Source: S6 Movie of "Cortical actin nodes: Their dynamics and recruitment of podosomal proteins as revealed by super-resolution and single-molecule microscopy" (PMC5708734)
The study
The authors use super-resolution and single-molecule fluorescence microscopy to study actin structures at and near the plasma membrane of cultured fibroblastic NRK (rat kidney) cells. In TIRF images, the actin label shows straight stress fibers and small punctate actin clusters; the fine actin meshwork is not resolved.

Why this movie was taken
It is one of several recordings of podosome-associated proteins, here the adaptor Tks5, viewed together with actin. Green is Lifeact-mGFP, which labels actin filaments. Red is Halo-tagged Tks5 labelled with the dye TMR, imaged at single-molecule sensitivity. Two-colour TIRF microscopy shows only the ventral membrane region facing the coverslip, within about 100 nm of the glass. There is a single merged panel, at 37°C, with no drug treatment mentioned. Recording was at 60 Hz (16.7 ms per frame); no clock is printed. The Methods say the two colours were generally recorded alternately, so green and red may not be strictly simultaneous. Scale bar 5 µm; the field is about 20 µm wide.

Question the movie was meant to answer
Where do individual Tks5 molecules appear relative to the actin structures, and how do they behave over time?

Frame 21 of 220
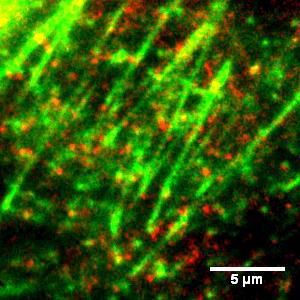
This is the ventral cortex of a living NRK fibroblast, where contractile actin bundles, small actin clusters and a fine meshwork (unresolved here) lie against the plasma membrane. Tks5 is a scaffold: in other cells its PX domain binds phosphoinositides, and its SH3 domains recruit actin regulators such as N-WASP, helping to build podosomes and invadopodia. Following individual molecules should show whether Tks5 docks at the actin clusters, and for how long, or only passes along the membrane.

The cell is spread and probably under tension: Lifeact marks roughly parallel stress fibers, several ending in thick, bright segments that are probably anchored at focal adhesions, although no adhesion marker is present. Between them lie submicron actin clusters, but no obvious rosette or large podosome core. Tks5 is already at the membrane as many discrete spots, mostly scattered between the fibers. Some coincide with or abut actin clusters, as in the close-up; others have no resolved actin beneath them, though unresolved meshwork could be there. A few overlap stress fibers.

The pattern fits Tks5 recruitment to small, podosome-like actin sites, but in so crowded a field some overlap must be chance. One frame cannot separate bound molecules from passing ones; persistence and shared movement will be the test.

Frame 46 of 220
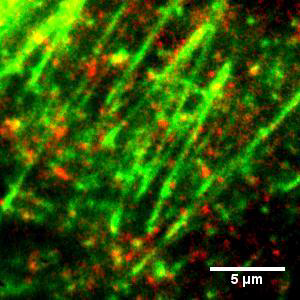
Within about 0.4 s, Tks5 separates into a held population and a rapidly exchanging one, while the actin beneath barely changes: the stress fibers and most actin clusters keep their places, as expected for structures that remodel over seconds or longer.

Some Tks5 spots stay put throughout. One sits on the isolated actin cluster toward the dim cell margin, another beside the end of a short fiber, and others lie where little actin is resolved. These molecules are probably tethered, perhaps to actin-associated partners or to unresolved meshwork. A cluster near the left edge remains decorated although its Tks5 signal fluctuates, so molecules may come and go at a lasting site.

Between these sites, many spots vanish or appear within a few frames. New arrivals argue against bleaching alone; brief membrane binding or lateral diffusion is likelier, though crowding prevents secure tracking. Persistence thus supports docking at some clusters, but is not exclusive to them.

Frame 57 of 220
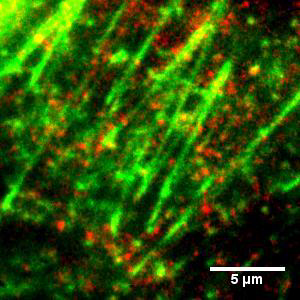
Tks5 turns over at actin sites that themselves persist: in about 0.18 s, individual clusters lose or gain Tks5 while keeping their Lifeact signal and position. The cluster near the left edge loses nearly all its Tks5 within a few frames, so it is not continuously decorated as I suggested. Conversely, the wedge-shaped actin patch between the fibers gains Tks5 along its lower end in the last few frames. Its actin hardly changes, so the new signal probably reflects molecules arriving by diffusion or from the cytosol rather than a new structure assembling. Bleaching could explain single losses, but not this gain.

A spot over little resolved actin beside the left-hand fiber, in place since the first frame, briefly has a second spot against it and then vanishes within about 0.05 s. So abrupt a loss, after a stay of at least 0.5 s, suits one molecule releasing or bleaching. The isolated cluster toward the dim margin and the spot beside the short fiber end, although about a quarter dimmer at the end, still hold their Tks5, so residence times probably differ between sites. Short visits to lasting actin sites are common, though crowding leaves chance overlap possible.

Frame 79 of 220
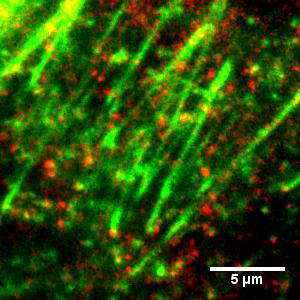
Over about 0.37 s, Tks5 comes and goes at some actin sites and settles at others, while the actin hardly changes. A small actin cluster between the left-hand fiber and the short actin bar, nearly bare at first, gains bright Tks5 about halfway through for roughly 0.1 s, loses most of it, and carries some again at the end. From about the same moment Tks5 occupies the lower tip of the short bar and stays to the end. The gain at the wedge-shaped patch was brief: its Tks5 soon leaves, returns twice and is gone again. The isolated cluster toward the dim margin dims by about a third but remains occupied.

Beside the left fiber, Tks5 appears over little resolved actin and jitters within a few tenths of a micrometre for about 0.25 s, suggesting confinement or weak tethering, although replacement by neighbouring molecules is possible. Two spots near the dim lower margin behave similarly. Tks5 retention therefore does not require a resolved actin cluster; unresolved meshwork or membrane lipids may contribute.

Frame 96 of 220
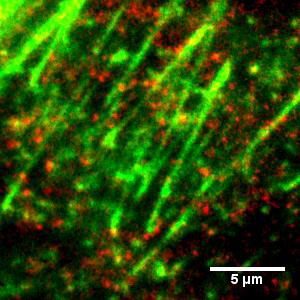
Tks5 now shows two contrasting behaviours side by side: sustained holding at a few sites and very short contacts elsewhere, on actin that again barely changes over about 0.28 s. The lower tip of the short actin bar, occupied for about 0.2 s before this interval, keeps its Tks5 throughout, consistent with binding to something at the bar's end, possibly an adhesion component, though rapid replacement could look the same. Just beyond the lower tip of the long central fiber, a new spot arrives within a few frames late on and stays.

The spot beside the left fiber also stays within a few tenths of a micrometre, extending its apparent stay to roughly 0.5 s, while its close neighbour disappears early. With little resolved actin beneath it, this strengthens the case for tethering to unresolved meshwork or membrane partners.

By contrast, the small cluster between that fiber and the bar has Tks5 at its border for only about 0.2 s before losing it, and the wedge-shaped patch gains it only momentarily. Groups near the fiber's lower end also disperse quickly. Local binding partners, rather than Lifeact brightness alone, probably set residence time.

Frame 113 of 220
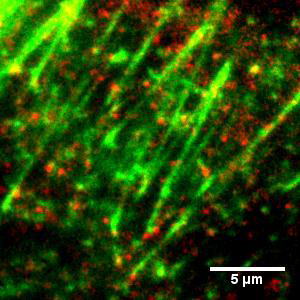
Tks5 keeps a few long-lived sites at the membrane while most contacts still turn over within a few frames, and the actin again hardly changes over about 0.28 s. The spot beside the left fiber persists throughout, extending its apparent stay to roughly 0.8 s, and a second spot joins it partway through and remains for about 0.1 s. With so little resolved actin there, a local binding patch that can hold more than one molecule is plausible, though chance proximity is not excluded.

The lower tip of the short bar also remains occupied, but its Tks5 dips and then brightens, so exchange at a lasting site is plausible, although one molecule fluctuating in brightness could look the same. A spot beside the bar appears, disappears and reappears, probably as repeated short visits. Tks5 also remains beside the end of the short fiber toward the dim margin.

By contrast, the small cluster between the left fiber and the bar carries only weak Tks5 that brightens briefly midway, and the left-edge group disperses. Resolved actin alone therefore still does not predict Tks5 retention.

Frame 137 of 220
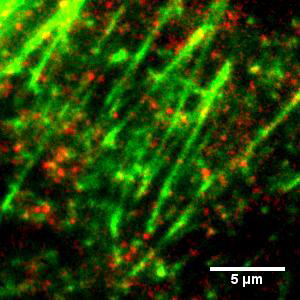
Tks5 stays held both as single spots and as small groups, while one actin end loses it; the actin again barely changes over about 0.4 s. The spots beside the short fiber end, on the isolated cluster and beside the central fiber have all been in place since the first frame, close to 2 s. Beside the left fiber, two neighbouring spots persist within a few tenths of a micrometre, and more Tks5 joins them at the end. A local patch with several binding places now fits better than chance proximity, although lone molecules cannot be told from replacements. Farther up, between fibers, a new spot arrives within about 0.07 s roughly half a micrometre from one already held, and stays.

Below the left fiber's end, Tks5 stays beside a small actin cluster and midway borders it on several sides. This is reminiscent of a podosome's core and rim, but the arrangement is irregular and may be chance. Nearby, an arc of Tks5 arrives over faint actin and soon thins to about one spot.

The short bar's lower tip loses its Tks5 about halfway through and stays bare, so occupancy there was prolonged but reversible. Bleaching could explain that loss, but not the gains elsewhere.

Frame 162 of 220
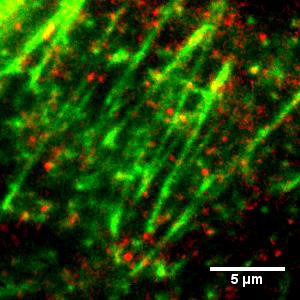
Tks5 resolves into a few held spots as most of its neighbours leave, while over about 0.4 s the actin again barely changes. Beside the left fiber, the late arrivals disperse within about 0.07 s, but the original pair stays until one spot disappears at the end, by release or bleaching. The site has now been occupied for about 1.6 s, possibly by successive molecules. I read those latecomers as support for several binding places; their quick departure leaves firm evidence for only about two.

Below that fiber's end, the pair beside the small actin cluster drops to one spot, without re-forming a rim, so the podosome-like arrangement looks more like chance. The wedge-shaped patch again receives Tks5 only briefly.

Below the short bar, a spot that has held its place since the first frame brightens by roughly half early on and stays bright for about 0.3 s beside a fiber end, as its looser neighbours leave. Another molecule probably joined an already occupied site, which local partners may hold in place.

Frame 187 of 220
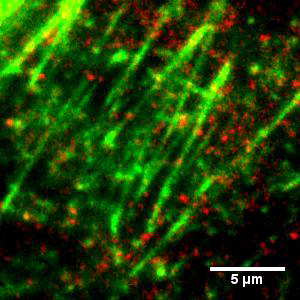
Tks5 holding proves site-specific but reversible over about 0.4 s, while the actin framework again barely changes. The long-lived spot beside the left fiber is lost within about 0.07 s, by release or bleaching; spots appear close by twice afterwards for under 0.1 s each, which suggests rebinding but could be chance. At the end, the spot beside the short fiber end, in place since the first frame, dims in stages and drops to background after about 2.7 s, as expected if a few molecules release or bleach one after another.

Between fibers farther up, two nearby spots over little resolved actin stay in place throughout, joined midway by a third for about 0.2 s. Tks5 also stays at the lower tip of the long central fiber, where adhesion components might retain it. Below the short bar, the bright spot falls back early to its former level and the place remains occupied, so it was probably not one fixed molecule.

Actin clusters differ too. One beside the central fiber keeps Tks5 and gains more at the end. The left-edge cluster is reoccupied about two-thirds of the way through and keeps its bright spot, whereas the isolated cluster farther out fluctuates, falls to about half and recovers briefly at the end. Some sites thus fill as others empty.

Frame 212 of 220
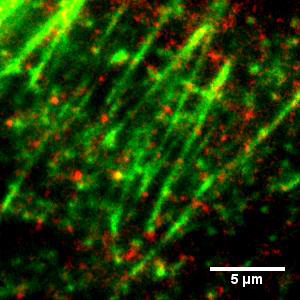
Tks5 makes new, apparently held contacts with actin clusters that were already there, while several of its longest-held spots are lost; the actin framework again barely changes over about 0.4 s. The small cluster between the left fiber and the short bar, often bare earlier, gains a bright Tks5 spot at its border within about 0.13 s and keeps it for nearly 0.3 s. A neighbouring cluster closer to the fibers is joined later by Tks5 that overlaps its Lifeact and remains for at least 0.13 s. These sites were visible before Tks5 arrived, so recruitment to existing actin or its partners is likelier than assembly of a new podosome.

The left-edge cluster stays occupied. The cluster beside the central fiber, occupied since the first frame, loses its Tks5 within about 0.03 s after some 2.8 s, and the isolated cluster becomes nearly bare at about the same time. One of the paired spots farther up and the spot at the central fiber's lower tip also vanish in about 0.03–0.05 s, the tip regaining only a weak signal. Such abrupt steps suit single molecules releasing or bleaching. Below the short bar the held spot stays in place, so loss is not general.

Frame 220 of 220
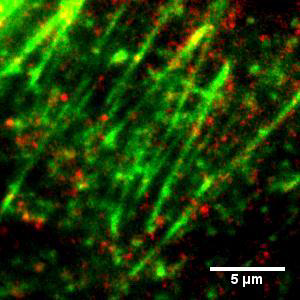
Tks5 goes on exchanging at the membrane over this last 0.13 s or so, on actin that stays in place. The cluster nearer the fibers loses its overlapping Tks5 within about 0.05 s but keeps its weaker Lifeact signal, so the contact I called apparently held was brief. The neighbouring cluster keeps Tks5 at its border, now for about 0.4 s, and the left-edge cluster stays occupied.

Farther up, a second spot appears about 0.7 µm from an existing one, and both are visible together before the first fades. This looks like one molecule replacing another nearby, not a jump. Between the central and right-hand fibers, a compact Tks5 group gives way to scattered spots that then thin out, by diffusion, release or bleaching.

Across the movie, Tks5 stays range from a few frames to 2.7 s or more, and the site below the short bar is occupied from the first frame to the last. Some of these sites are actin clusters or fiber ends and some have no resolved actin, so held molecules and passing ones coexist on the same membrane. No podosome visibly assembles, and crowding still leaves some overlap to chance.

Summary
The ventral cortex of this NRK fibroblast acts as a nearly fixed actin scaffold over which Tks5 shows two behaviours. In the 3.3 s recorded (frames 21–220), stress fibers and most actin clusters keep their places. About 85% of detected Tks5 appearances last under 0.1 s, although some faint ones may be noise. A smaller set is held: about 190 spots stay for at least 0.4 s and about 50 for at least 1 s, far beyond chance recurrence.

The isolated cluster toward the dim margin, the cluster beside the central fiber and a spot beside the short fiber end carry Tks5 from the first frame for about 2.7–2.8 s, then lose it. The patch beside the left fiber is occupied for about 1.6 s and the short bar's lower tip for about 0.9 s. A small, often bare cluster holds Tks5 at its border for the last 0.4 s. Several losses take only two or three frames, as expected for single molecules releasing or bleaching. Most long stays begin after the first frames, so Tks5 keeps arriving even though overall signal falls by about 40%, probably through bleaching. No podosome visibly assembles.

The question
The movie answers this partly. Tks5 appears on or beside some actin clusters (frames 21, 113, 212), at some fiber ends (79, 113), and often where no actin is resolved (113, 187). Roughly 25–33% of Tks5 spots lie on local Lifeact peaks, against about 15% when the same positions are displaced; the range reflects allowance for possible Lifeact bleed-through. Actin sites are therefore favoured about twofold, yet most spots lie elsewhere. The held spots are no more concentrated on actin than the brief ones, so resolved actin does not by itself set residence time. The Lifeact-TM, N-WASP and Tks4 recordings show a similar excess, so it is not unique to Tks5. Clusters often outlast their Tks5, so recruitment to existing sites fits best. Crowding prevents secure tracking, bleaching and the short recording cut off stays, and the fine meshwork is unresolved, so true residence times remain open.

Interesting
1. Tks5 is held where little actin is resolved. Nearly 2 µm below the short bar, one site is occupied from first frame to last, and steps up by about half for roughly 0.4 s (frames 143–167). This could mark a lipid or scaffold patch; the persistence is sure, the cause is not. Test with sparse labelling, a phosphoinositide sensor and PX-domain mutants.

2. Tks5 signal persists along one thick fiber segment (frames 21, 79, 113, 220), while the short bar, almost as strong in Lifeact, has very little along its length. The segments may differ in adhesion partners or age. Simple Lifeact bleed-through cannot explain the contrast; out-of-focus or overlapping signal still could. Test with paxillin imaging.

3. Clusters with strong Lifeact differ in Tks5. A bright one between the upper fibers receives only brief visits, while the dimmer left-edge cluster gains a spot at about frame 179 and keeps it to the end. They may differ in composition or maturity. Confidence is low, given few sites and a short recording. Test by imaging cortactin or N-WASP with Tks5 over minutes.

